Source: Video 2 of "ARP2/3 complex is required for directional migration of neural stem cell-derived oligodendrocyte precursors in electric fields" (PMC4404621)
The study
The authors isolate neural stem cells from the brains of ARPC2+/+ and ARPC2−/− mouse embryos, turn them into oligodendrocyte precursor cells grown as floating clusters (oligospheres), let these attach to a coated glass chamber, and film the cells with or without a steady electric field. ARPC2 is a subunit of the actin-nucleating ARP2/3 complex.

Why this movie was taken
It is the control with normal ARPC2 (ARPC2+/+) and no electric field applied. A single panel shows an attached oligosphere and the cells around it, 10 to 18 h after seeding. No fluorescent marker is used; the greyscale image looks like phase contrast, though the paper does not name the mode. Images were taken every 5 min over a 2 h period (24 frames). No clock or scale bar is visible in the frames.

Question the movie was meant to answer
Without an electric field, how do ARPC2+/+ cells around the oligosphere move over 2 h, and do they favour any direction?

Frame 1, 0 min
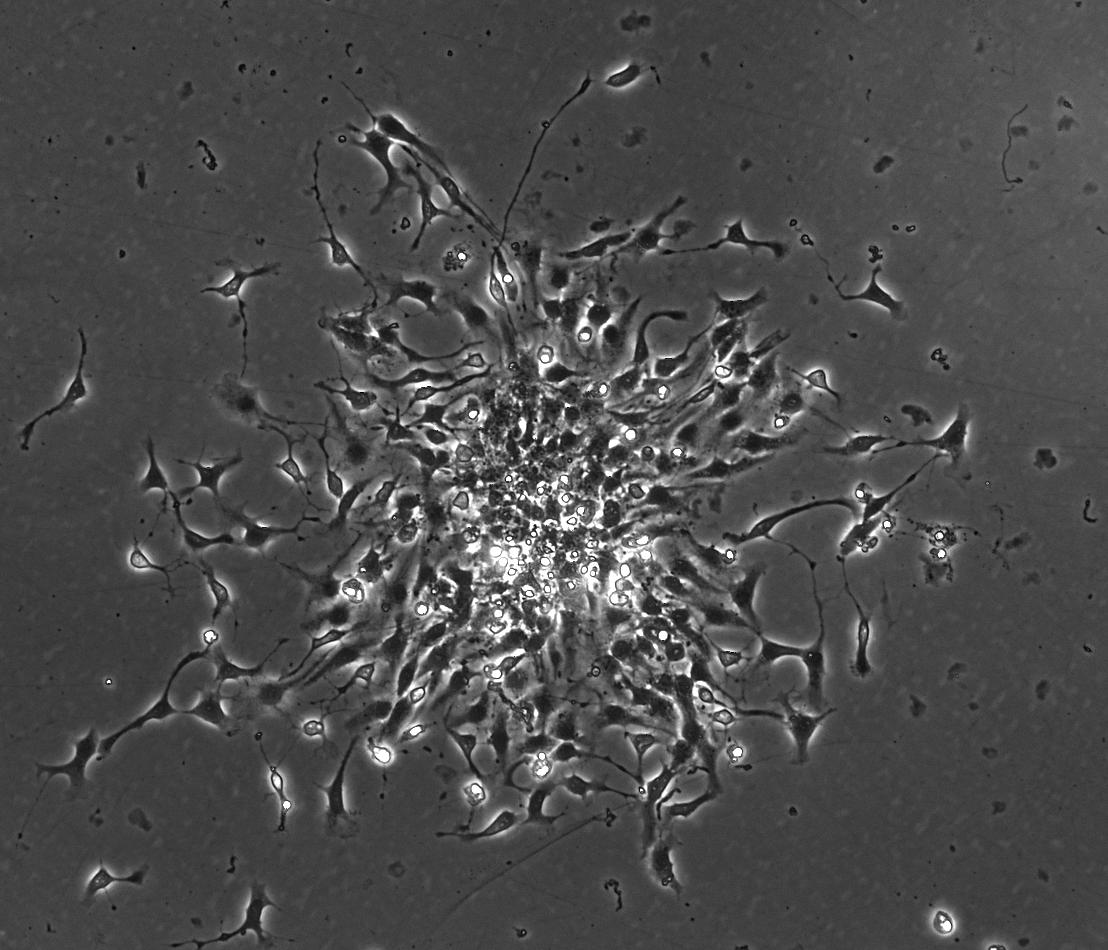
An oligosphere has attached to the coated glass and its cells are emigrating from it, as neural stem cell-derived spheres generally do once they meet an adhesive surface. Behind the scattered leaders, cells still crowd the core, where small, rounded, phase-bright cells sit on top of others and are probably loosely attached, dividing or dying. Around it, flatter cells lie elongated along the radii, and beyond them single cells have already reached open substrate on every side, so outward spread was well under way before filming began.

The outer cells are mostly bipolar or have a few branches, the shape expected of oligodendrocyte precursors, though without a marker some could be other neural lineages. In such cells, a leading process explores, adheres and pulls the soma after it. ARP2/3, intact here, nucleates the branched actin that drives lamellipodial protrusion; the broad, fan-like process ends on several cells fit that, but one frame cannot show them advancing. Some cells touch neighbours through long, thin processes, which may guide or restrain them.

With no field imposed, the remaining cues are probably crowding, contact and local adhesion. The halo is roughly radial with uneven gaps, so the test is whether cells share any common heading over 2 h.

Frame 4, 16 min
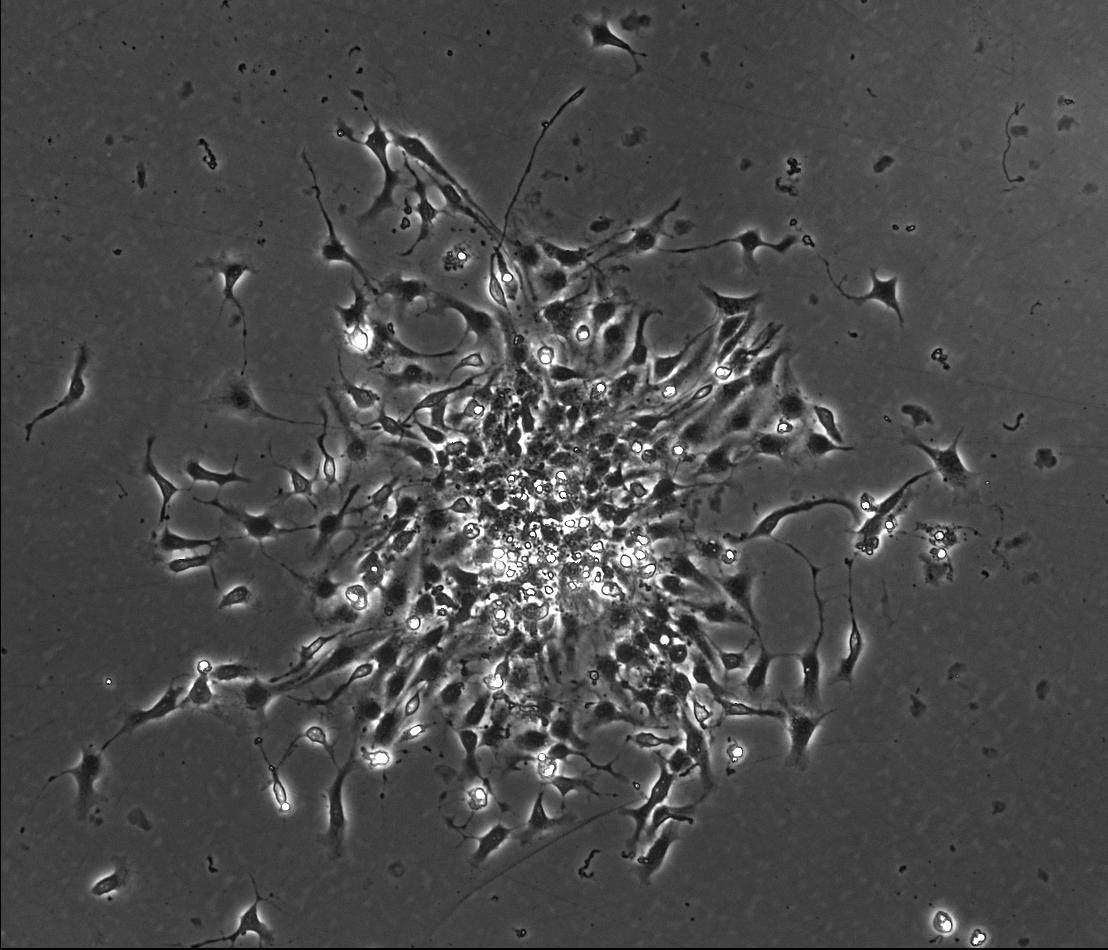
Without a field, the outer cells are exploring and changing direction individually, with no common heading so far. The solitary cell beyond the long, thin process moves farther outward, switching from bipolar to branched and back to elongated, while that process stays nearly in place. Other cells go the opposite way: one on the left flank moves in toward the oligosphere, and on the right a bipolar cell slides back toward the halo, losing its link to the branched leader beyond it.

Processes turn over faster than cell bodies travel. Several left-flank cells draw in branches and become compact, and an isolated cell below them extends a process by 5 min and then shortens by 16 min. Such cycles probably reflect ARP2/3-driven protrusion followed by myosin-driven retraction wherever adhesions fail to hold.

At the upper-left halo edge, a flat, granular patch becomes phase-bright between 5 and 10 min, so a cell there has probably rounded up. Mitosis, detachment or death could each explain it.

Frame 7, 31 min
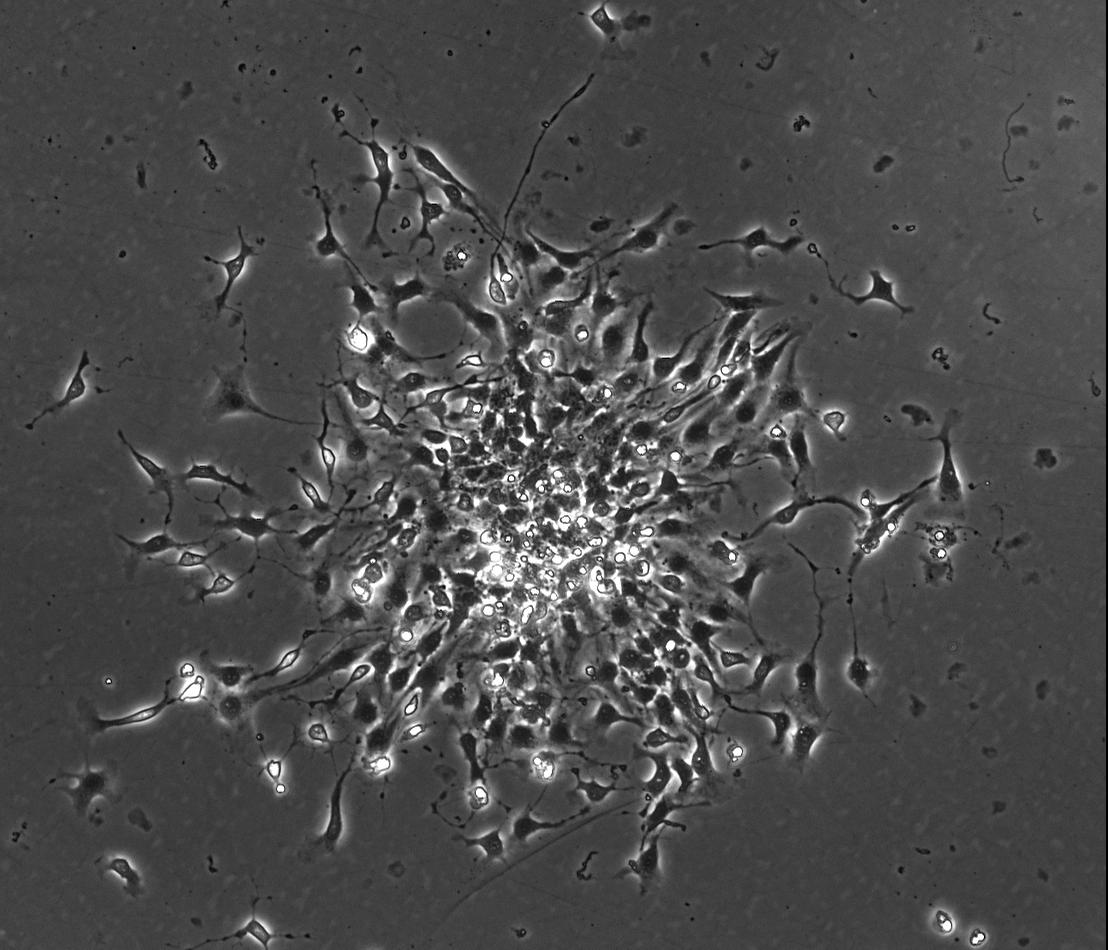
The cells keep renewing their polarity rather than settling on a heading, and contacts between them break as they do. On the left flank, the cell that was compact at 16 min re-extends by 21 min and is branched by 31 min, so retraction was a pause before another round of protrusion. On the right, the outer leader narrows and turns a broad front along the halo's edge instead of outward, as expected if one lamellipodium outcompetes the others; ARP2/3 probably builds it.

Somas move too. The solitary cell continues outward to its farthest point by 26 min, then stops gaining ground and becomes compact by 31 min. Below the right leader, a bipolar cell slides along its own axis, more around the halo's flank than away from it, leaving a thin trailing process. At the upper right, the cell inward of the branched leader withdraws its long process from the halo, and at the lower left the chain separates from its leader by 21 min. Within that chain another cell becomes compact and phase-bright, probably losing adhesion, though early mitosis or death is possible.

The long process, nearly stationary until now, lengthens slightly outward.

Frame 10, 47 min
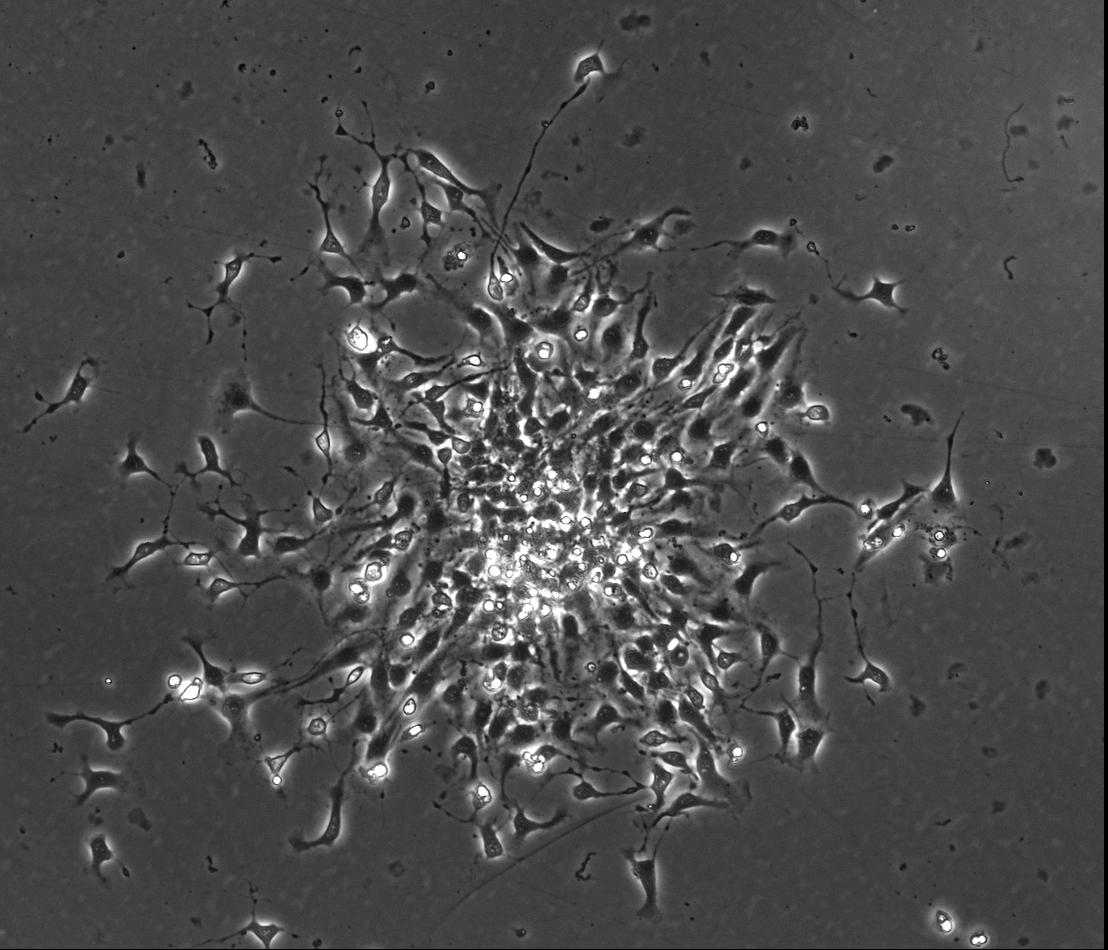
Without a field, the cells still choose headings one by one, and now some reverse outright. The solitary cell that had travelled outward moves steadily back until its body reaches the tip of the long process from the halo. That process hardly moves, so the cell makes the approach; chance, contact or a local cue could explain it.

Elsewhere a cell advances outward: the front cell of the lower-left chain, which now leads it, extends a longer front and its soma follows, leaving a thin tail that runs back to the bright chain cell and the small round body beside it. A bottom-edge cell pushes a broad front outward while its soma stays almost where it was, so protrusion alone does not carry a cell forward. The isolated lower-left cell drifts sideways instead.

On the left flank, an elongated cell rounds up by 37 min, then sends a broad process roughly perpendicular to its old axis by 42 min. It probably collapsed its old adhesions before ARP2/3-driven protrusion set a new front. The right leader's broad front, conversely, shrinks to a thin process.

The bright chain cell remains compact without visibly dividing, leaving its fate open.

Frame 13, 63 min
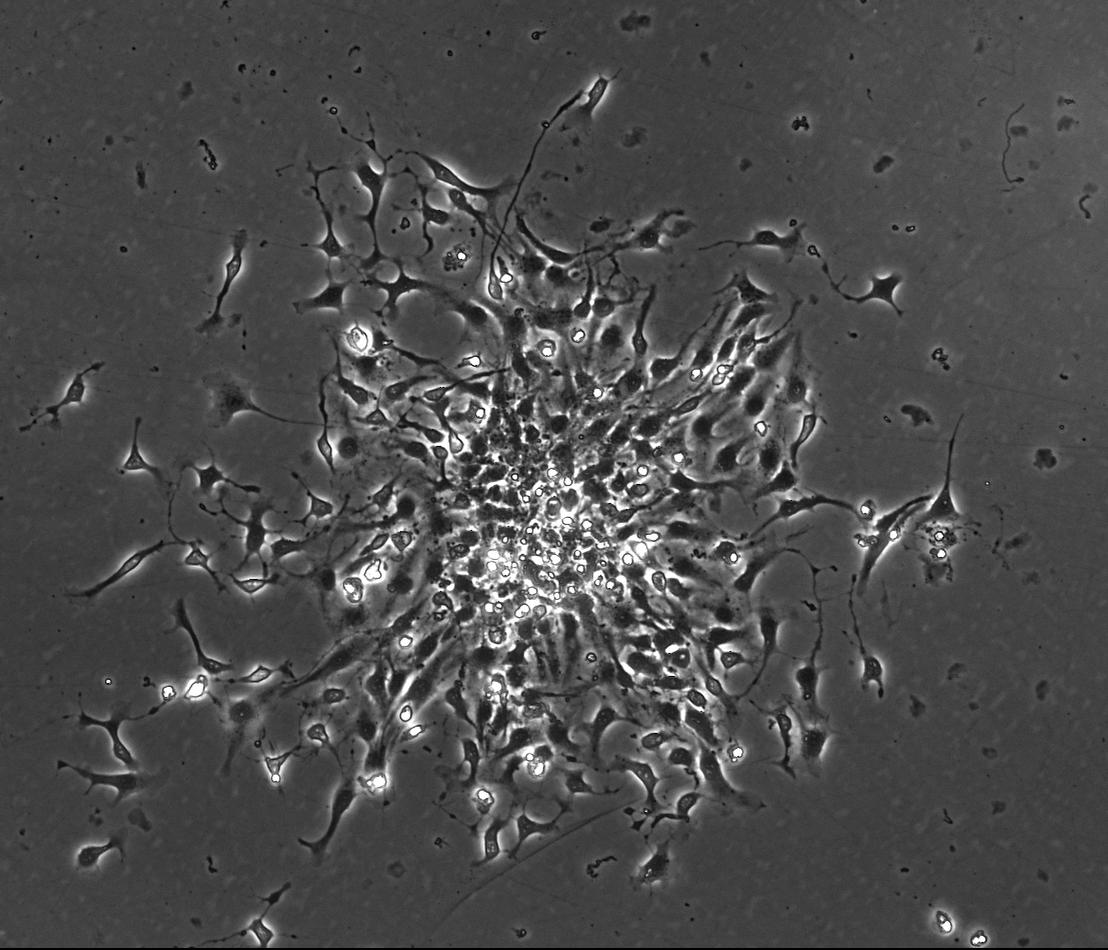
Halfway through, the cells still advance, stall and turn independently, and none of the headings has become common. The front cell of the lower-left chain loses its long outward front and sends a process toward the neighbour below, so its advance stalls. That neighbour, the chain's former leader, stretches at both ends at once, and its soma shifts toward the halo rather than away. The bottom-edge cell likewise draws in its front and becomes compact. A left-flank bipolar cell meanwhile lengthens outward.

Branch selection is clearest at the upper left, where a multi-branched cell resolves into a spindle by 57 min. Probably one protrusion keeps its adhesions and ARP2/3-built actin while myosin tension pulls in the others. The solitary cell above also rounds, then elongates beside the halo process's tip, perhaps using it as a guide, though its earlier return could still be chance.

On the right, a rounded halo-edge cell elongates, so phase-brightness can be reversible. The upper-left rounded cell stays bright without visible division nearly an hour on, which makes ordinary mitosis less likely.

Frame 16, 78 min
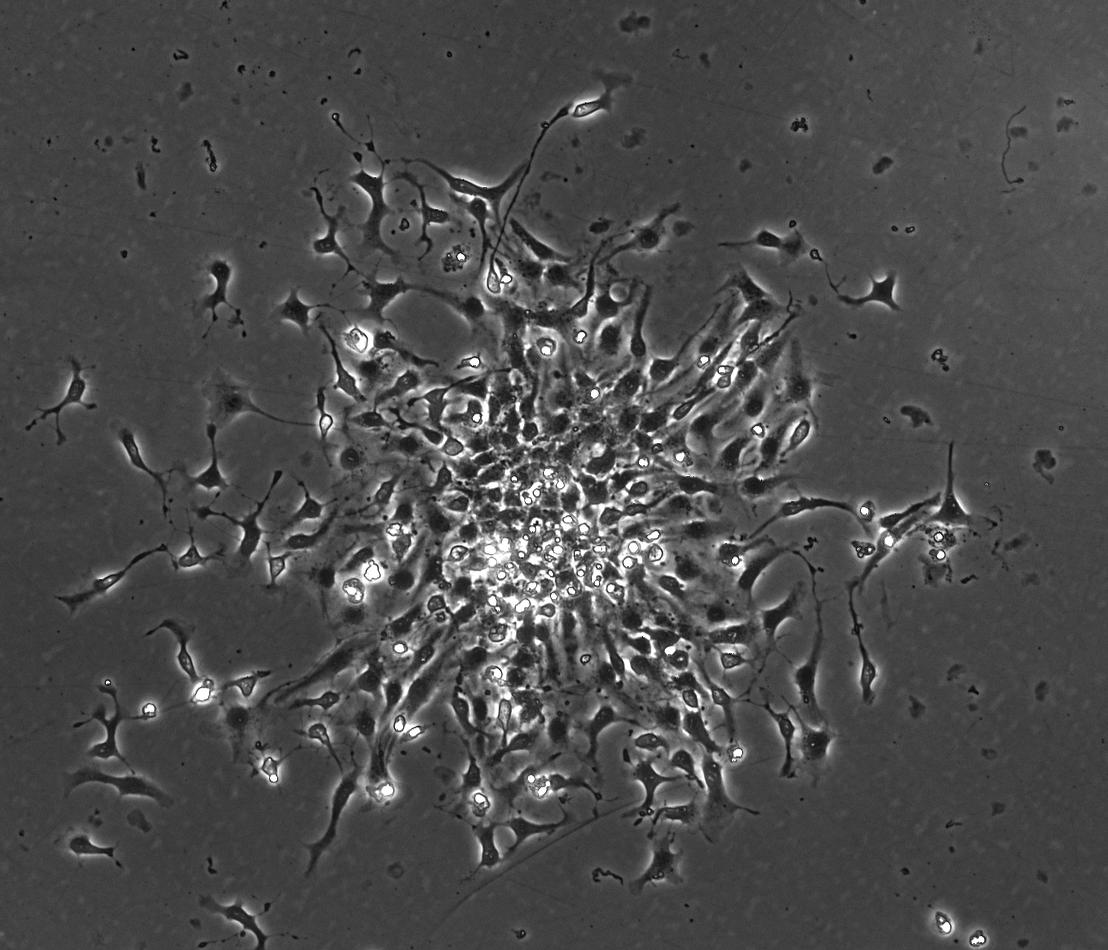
The cells continue to repolarise one at a time, and those protruding hardest still point different ways. The solitary cell beyond the halo first slides farther inward alongside the long process, past its earlier tip position, until 73 min, which fits the process acting as a guide. The tip appears pushed or drawn back toward the halo meanwhile. By 78 min the cell lies end to end with that tip and spreads a broad front away from it. This pattern resembles contact inhibition of locomotion, with ARP2/3-driven protrusion favoured opposite the contact; in zebrafish, oligodendrocyte precursor processes retract on touching certain other glia (PMC4181976). The soma has barely begun to follow, so this is only a guess.

The upper-left spindle shortens and forks at its inner end, so its bipolar state was temporary. The bottom-edge cell spreads again, now sideways. On the left flank, the bipolar cell's soma advances outward, while another turns and moves inward to the halo.

At the lower left, the small round body that has accompanied the chain since the start, and sat beside the bright cell, leaves that cell quickly between 63 and 68 min and shifts toward the chain's front cell. It lies along that cell's tail, so it is probably towed as the tail shortens rather than crawling.

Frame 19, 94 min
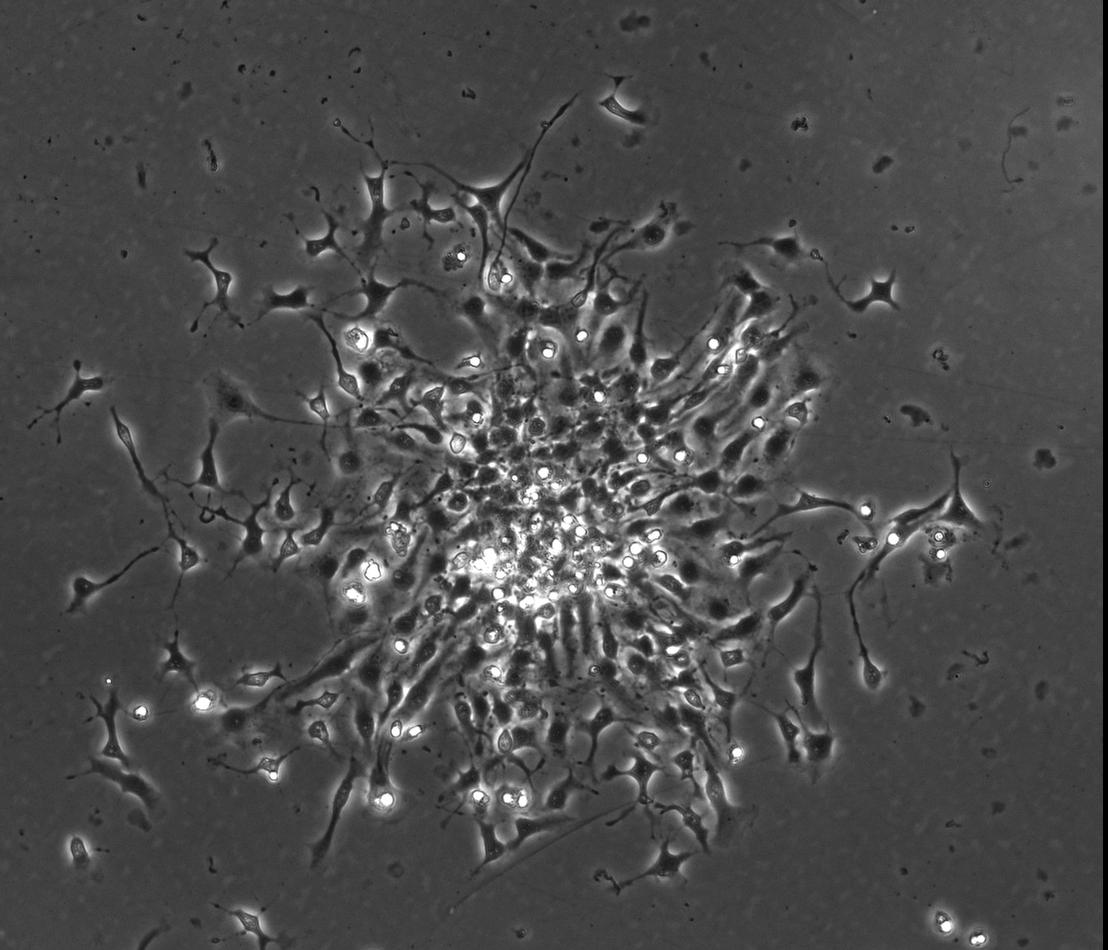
The cells keep making and breaking contacts, and still share no heading. The solitary cell beyond the halo releases the long process's tip by 83 min as its soma shifts away from it, and the tip springs back outward, so it had probably been displaced by the contact. The cell then swings its axis across its former line and slides mainly sideways, no farther from the oligosphere. The soma has now followed its front away from the contact, which strengthens the contact-inhibition reading, though one separation could be chance or simple loss of adhesion.

On the left flank, two bipolar cells shift their somas outward at different angles. The lower one's soma moves up into its front as its leading process shortens, consistent with myosin-driven contraction pulling the soma toward adhesions ARP2/3-built protrusion had set. The isolated lower-left cell instead draws in its process and rounds up, and the bottom-edge cell stretches sideways.

Two compact, phase-bright cells, one at the left halo edge and one at the lower left, extend processes again, so rounding is often a reversible loss of spreading rather than death. The upper-left rounded cell remains bright and undivided.

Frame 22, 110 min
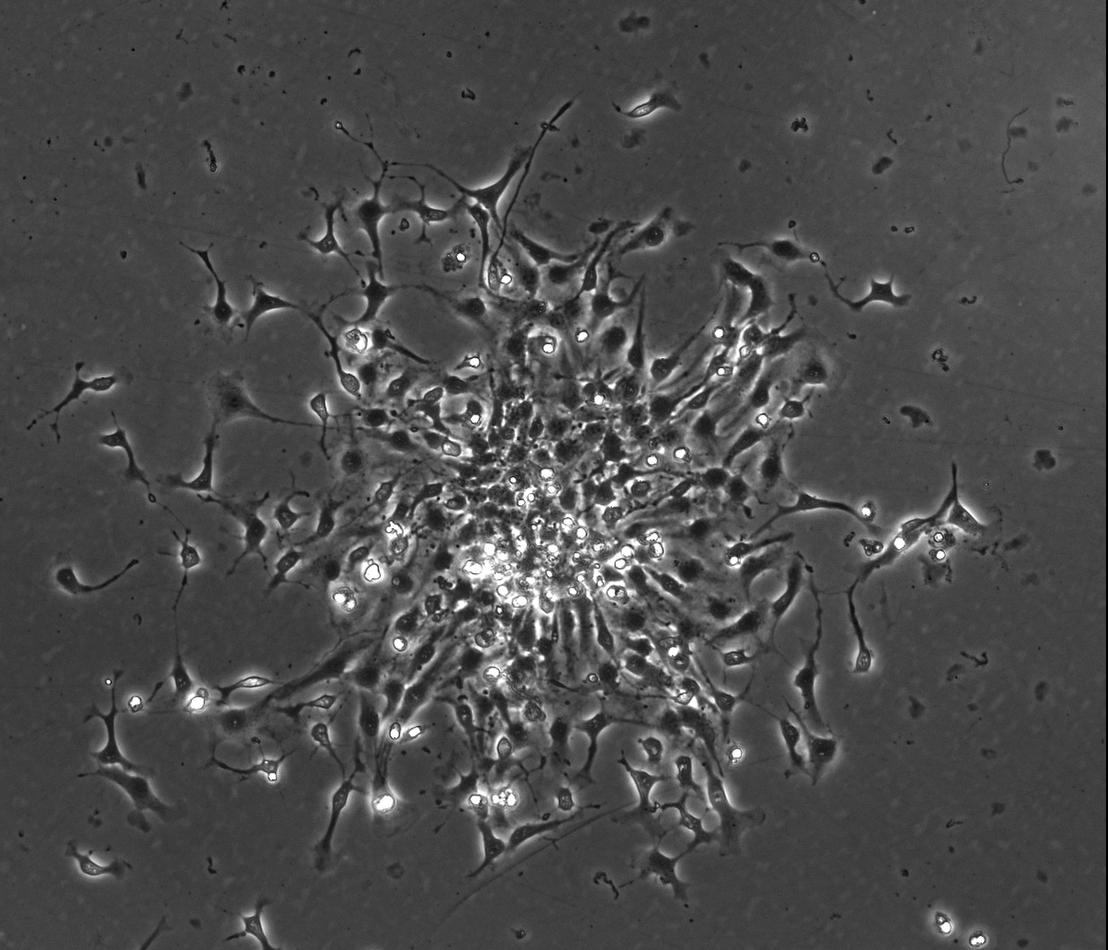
The cells keep relocating individually, now partly by releasing their rears, and still share no heading. Two left-flank cells show this. The upper bipolar cell shortens as its soma reaches the outer end, leaving only a thin trailing link. The lower cell's soma shifts slightly outward while its inward process lets go of its old end and curls. Myosin contraction and loss of rear adhesions probably do this, complementing ARP2/3-driven protrusion at the front.

At the upper left, the spindle's soma moves inward while a compact halo cell elongates and moves outward, until the two nearly meet, so opposite headings coexist within one neighbourhood. The solitary cell beyond the halo keeps drifting mainly sideways and swings its axis again, without any visible contact, so contact alone does not explain its turning.

The isolated lower-left cell, rounded at 94 min, has respread with processes at both ends, further evidence that rounding is often reversible. The bottom-edge cell, conversely, withdraws its sideways process. The upper-left rounded cell remains undivided.

